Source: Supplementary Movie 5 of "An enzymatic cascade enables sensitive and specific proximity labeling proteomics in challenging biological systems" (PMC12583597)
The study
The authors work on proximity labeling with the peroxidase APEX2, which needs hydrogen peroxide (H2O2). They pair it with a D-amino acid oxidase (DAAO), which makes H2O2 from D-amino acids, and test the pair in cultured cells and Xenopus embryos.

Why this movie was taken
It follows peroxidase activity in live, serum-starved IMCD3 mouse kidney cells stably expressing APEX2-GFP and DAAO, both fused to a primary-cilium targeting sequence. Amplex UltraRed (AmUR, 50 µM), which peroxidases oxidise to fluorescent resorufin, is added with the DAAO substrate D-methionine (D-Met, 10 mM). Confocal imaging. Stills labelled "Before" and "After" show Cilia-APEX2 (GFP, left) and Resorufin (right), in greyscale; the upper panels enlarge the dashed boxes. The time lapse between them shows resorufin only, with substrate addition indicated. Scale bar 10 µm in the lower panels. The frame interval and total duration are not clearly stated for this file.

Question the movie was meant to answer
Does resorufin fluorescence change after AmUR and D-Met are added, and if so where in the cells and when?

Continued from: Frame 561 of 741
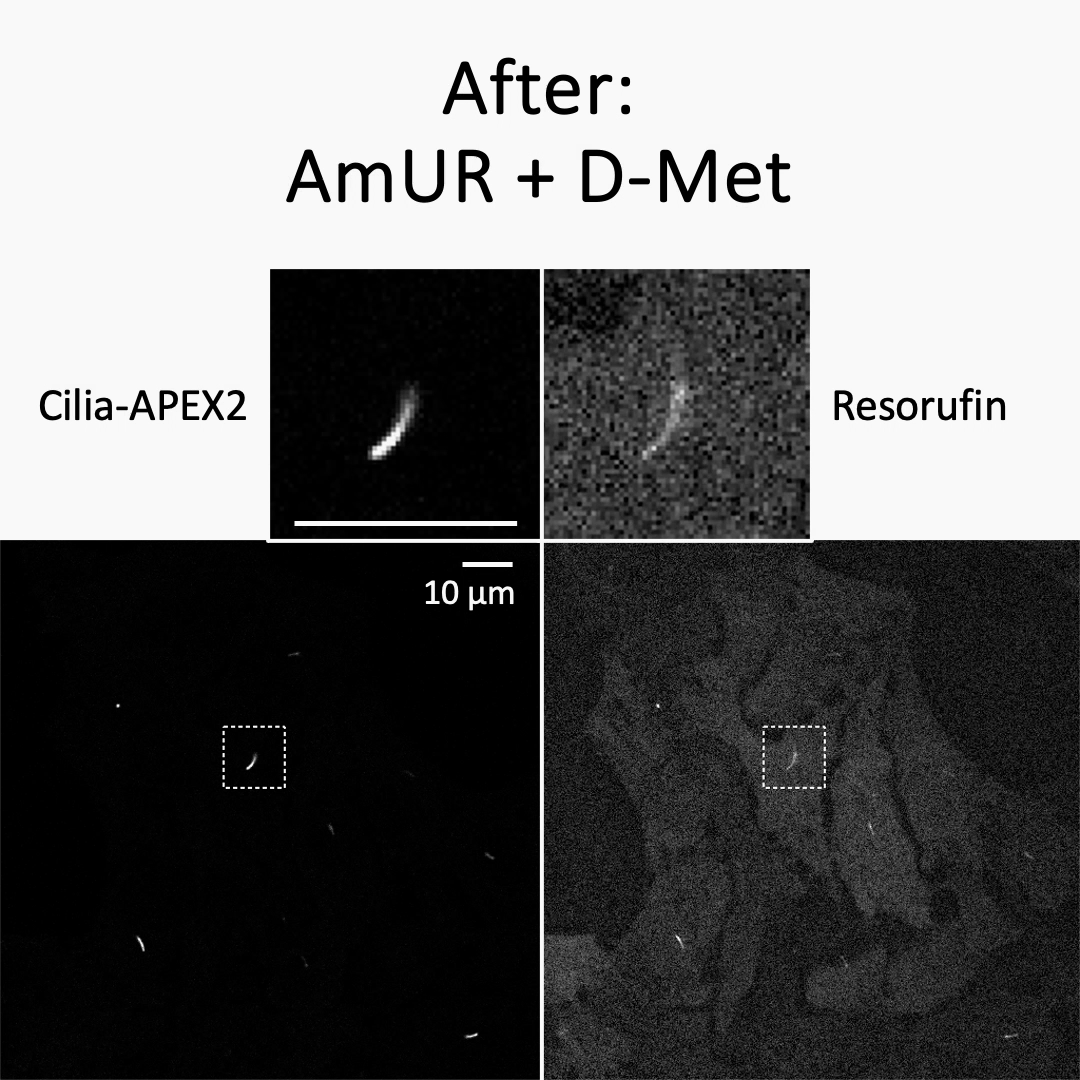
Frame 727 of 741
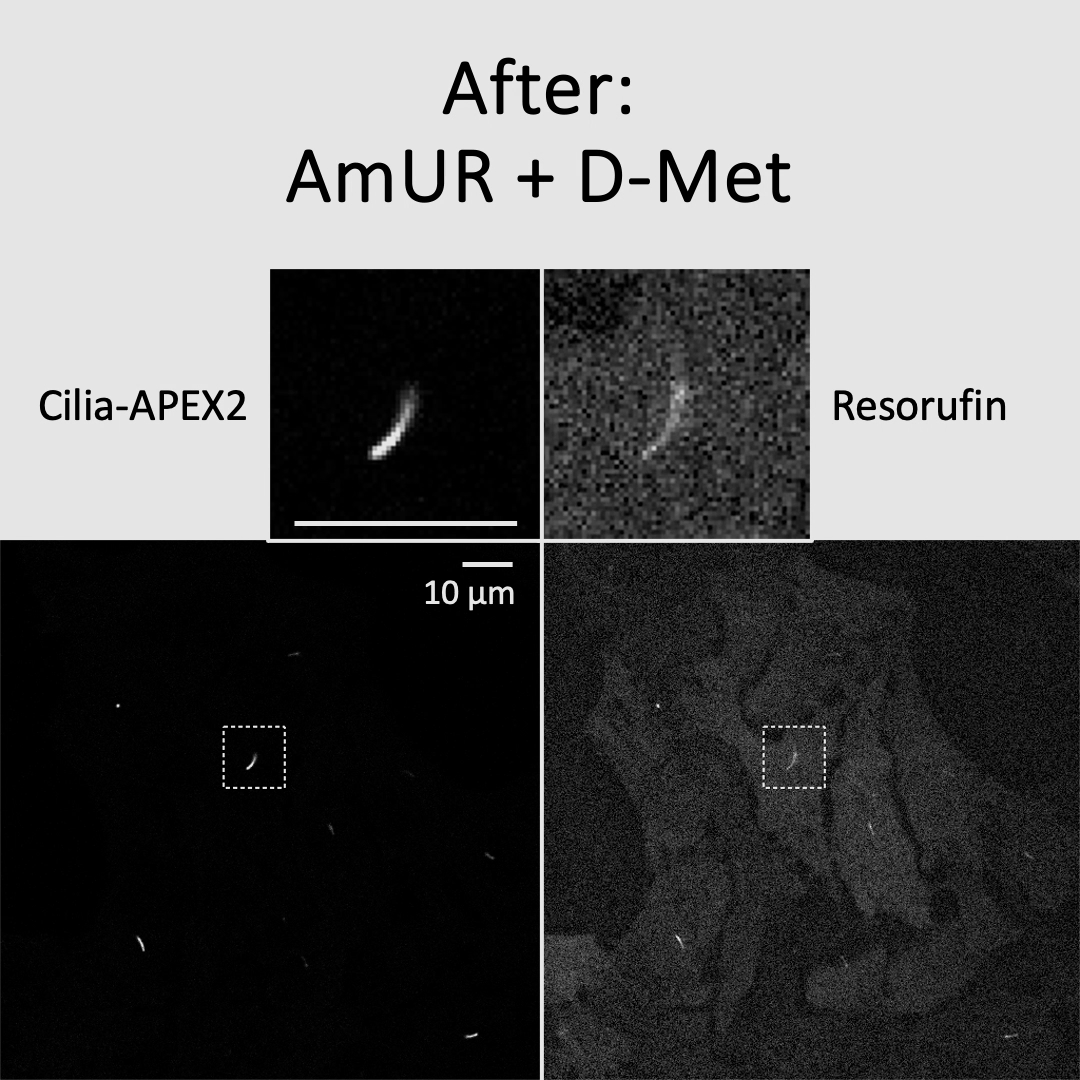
The ciliary relay did not change over this interval. APEX2-GFP stays in the same rods and spot, and resorufin keeps the same pattern in cilia and cell bodies. Both look slightly fainter at the end only because the "After" still has begun to fade out, labels included, so the dimming is not loss of enzyme or product.

Taken together, the movie shows resorufin appearing first at APEX2-positive cilia, from about 12–14 s after the clock starts and earliest in those with most APEX2-GFP, then in cell bodies, and only after about 60 s in the medium, while the enzyme stays in place. The likeliest account is that ciliary DAAO supplies enough H2O2 to drive its APEX2 partner, and that some of the small product then leaves the cilium. The early ciliary signal and its order support local production. The later haze is weaker evidence, since some cells without a visible cilium also filled, the medium came to outshine the cells, and these frames include no control without D-Met or without either enzyme.

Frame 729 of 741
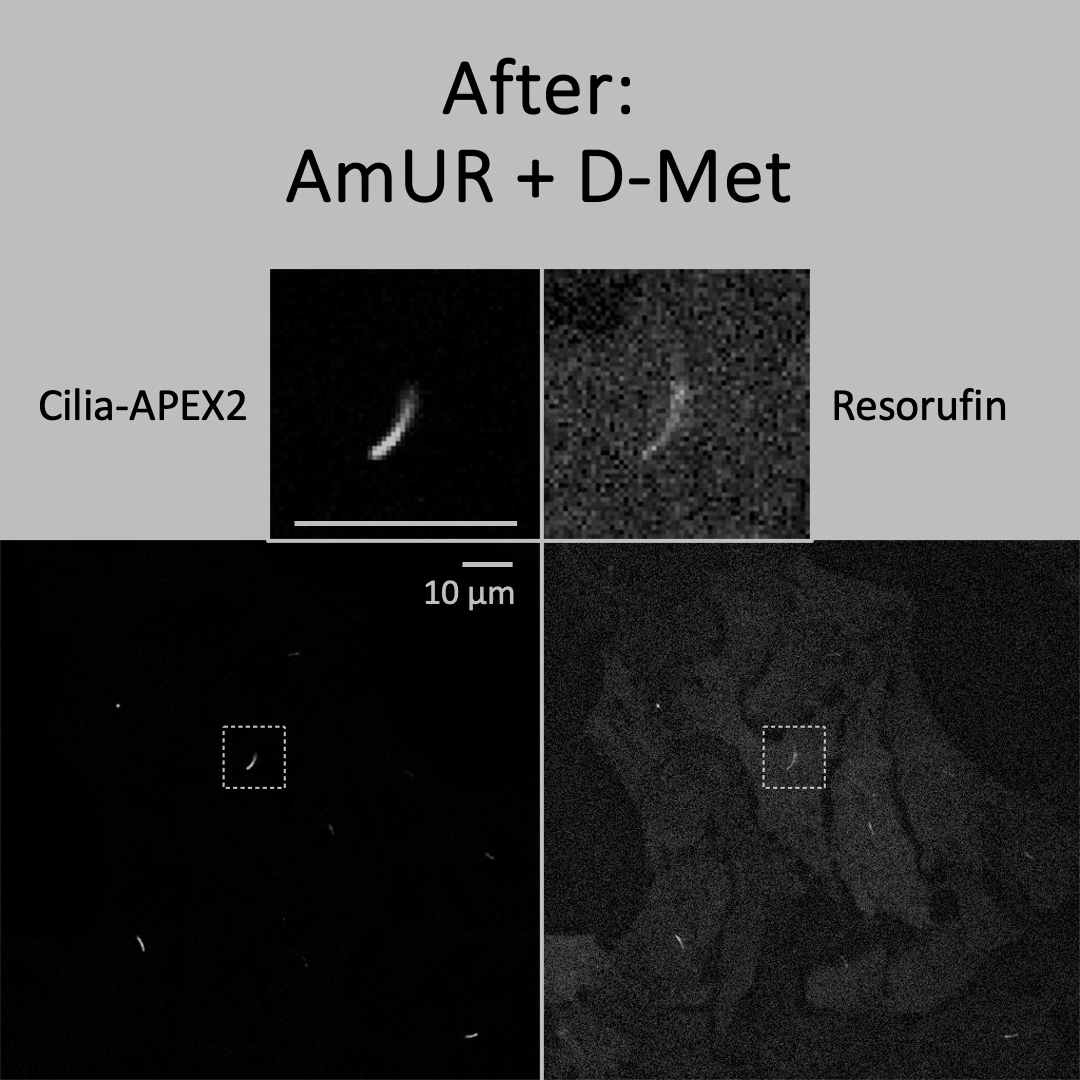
The ciliary relay did not change over this interval. APEX2-GFP stays in the same rods and spot, and resorufin keeps its pattern in cilia and cell bodies. Both look dimmer only because the "After" still is fading out, labels included, so neither enzyme nor product is being lost.

The movie does not show the route by which resorufin leaves cilia. Product could pass through the ciliary base into the cell body, or cross the ciliary membrane into the medium and enter cells from there. In the time lapse the cell bodies filled while the medium was still dark, which favours the first route or oxidation inside the cells for the early haze, although product diluted in a large volume of medium would be hard to see. The bright medium late in the time lapse shows that cells could also have taken up dye from outside by then. AmUR oxidised outside cilia remains possible for both.

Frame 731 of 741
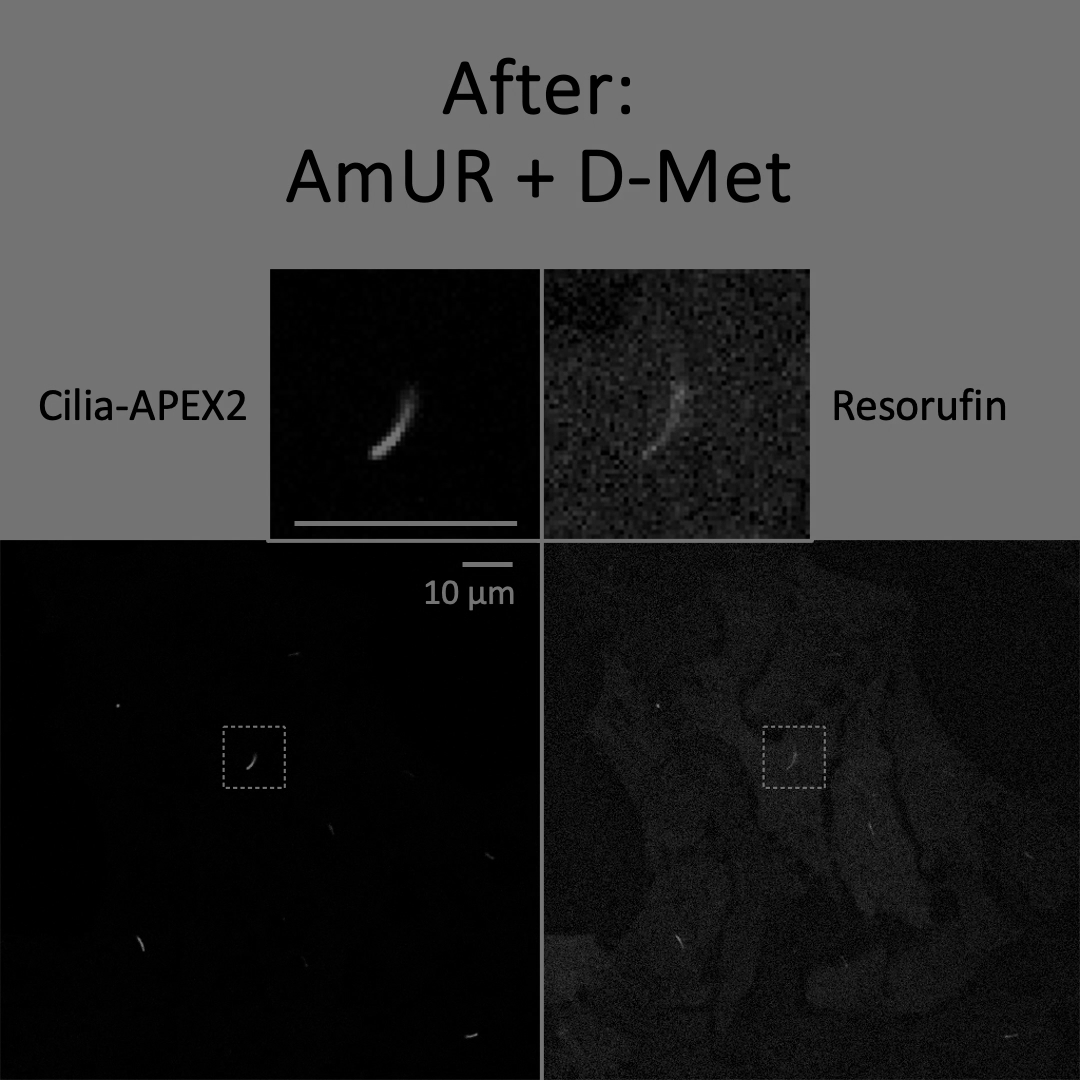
The ciliary relay did not change over this interval. APEX2-GFP stays in the same rods and spot, and resorufin keeps its pattern in cilia and cell bodies. Both look dimmer only because the "After" still is fading out further, labels included, so neither enzyme nor product is being lost.

The still also bears on how the cells tolerated the reaction. After making their own H2O2, they remain spread with extended margins, and APEX2-GFP still marks intact-looking cilia, so there is no sign of gross rounding or wholesale loss of cilia. That fits H2O2 made in a tiny compartment and largely consumed or diluted by the cell. It does not exclude milder oxidative stress or later damage, and because GFP reports where APEX2 is rather than whether its heme still works, the enzyme could be present but partly inactivated.

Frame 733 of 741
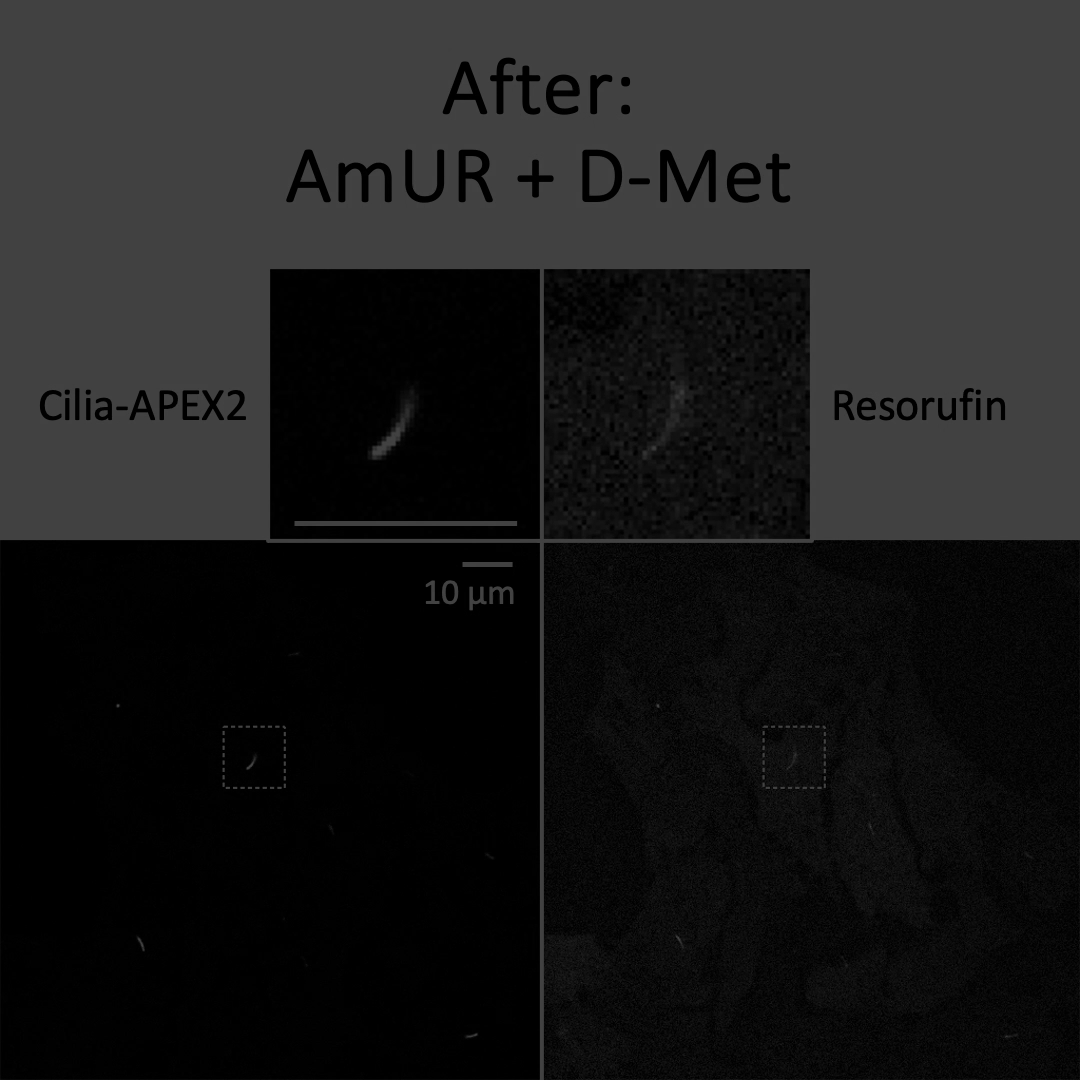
The ciliary relay did not change over this interval. APEX2-GFP stays in the same rods and spot, and resorufin keeps its pattern in cilia and cell bodies. Both look dimmer only because the "After" still is fading further toward black, labels included, so this shows neither loss of enzyme nor loss of product.

The cells' intact look does not reveal how much H2O2 escaped the cilia, because the movie does not measure H2O2 itself. At the cilia, resorufin probably counts the H2O2 that APEX2 spent on AmUR; H2O2 that reached the cell and was destroyed by its own enzymes is invisible. In cell bodies even that link is uncertain, since in other cultured cells carboxylesterase makes resorufin from the related Amplex Red without any H2O2 [PMC4708625]. With no clock on the still, the cells' intact appearance also covers only an unknown, possibly short, exposure.

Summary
Serum-starved IMCD3 kidney cells carry an enzyme relay in their primary cilia: DAAO should make H2O2 from D-Met, and APEX2 should spend it oxidising AmUR to resorufin. Before feeding, APEX2-GFP marked scattered cilia and resorufin was dark. In the time lapse, the boxed cilium was dark at 10 s, showed product from about 12–14 s, was filled by 20 s and neared the display's ceiling by about 40 s. Other APEX2-positive cilia followed roughly in order of their APEX2-GFP. A haze built up in cell bodies from about 18–20 s while the medium stayed dark until about 60 s; the medium then rose faster and outshone the cells, on one side from about 83 s and on the other from about 100 s. In the undated "After" still, all APEX2-positive cilia in view held resorufin and cell bodies stood out above their surroundings, while APEX2-GFP stayed in cilia. The enzyme thus remained in place while some of its small product probably escaped, although AmUR may also have been oxidised elsewhere.

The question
Yes, resorufin rises after AmUR and D-Met are added. It is absent in the "Before" still (frames 23–195), concentrated in APEX2-positive cilia within about 20 s (frame 351), diffuse in cells by 66 s (frame 441), and then in the medium and the gaps between cells (frames 491–545). The "After" still (frames 555–561) confirms product in cilia and cell bodies. In the companion movie, where H2O2 is added instead of D-Met, resorufin floods the whole field by about 15–20 s, so the early confinement to cilia fits H2O2 made locally, although display settings may differ. The movie answers where and when clearly for the early ciliary rise, but only partly for the later spread, because focus may drift and the still has no clock. It does not prove the cause: these frames lack controls without D-Met, DAAO or APEX2, and they do not measure H2O2.

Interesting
First, the boxed cilium stayed sharply brighter than its surroundings through 109 s, although free resorufin should leave quickly. Continued production or binding could explain this; I am moderately sure retention or supply matters. Photobleaching resorufin in the cilium and timing its recovery, with and without catalase or after D-Met washout, would help separate them.

Second, cilia with more APEX2-GFP gained resorufin earlier and brighter, yet by the "After" still product differed less between cilia than enzyme did. APEX2 may set the early rate, with DAAO supply or escape limiting the final level; DAAO was not imaged and only nine cilia could be compared. A few bright bodies in the time lapse, including a rod and dot that lit up between about 40 and 50 s, had no APEX2-GFP counterpart. Tagging DAAO separately and imaging both channels together in z-stacks would test this.

Third, cells filled before the medium, then the medium outshone them, then cells were brighter again in the "After" still. A passive leak from these cells should not by itself lift the medium above them, so dye may also have formed in the medium or arrived by mixing. Some cells without a visible cilium also filled; in other cultured cells, carboxylesterase makes resorufin from the related Amplex Red without H2O2 [PMC4708625]. Confidence is low to moderate. AmUR without D-Met, extracellular catalase, an esterase inhibitor, and resorufin added to unlabelled cells and washed out would separate these.

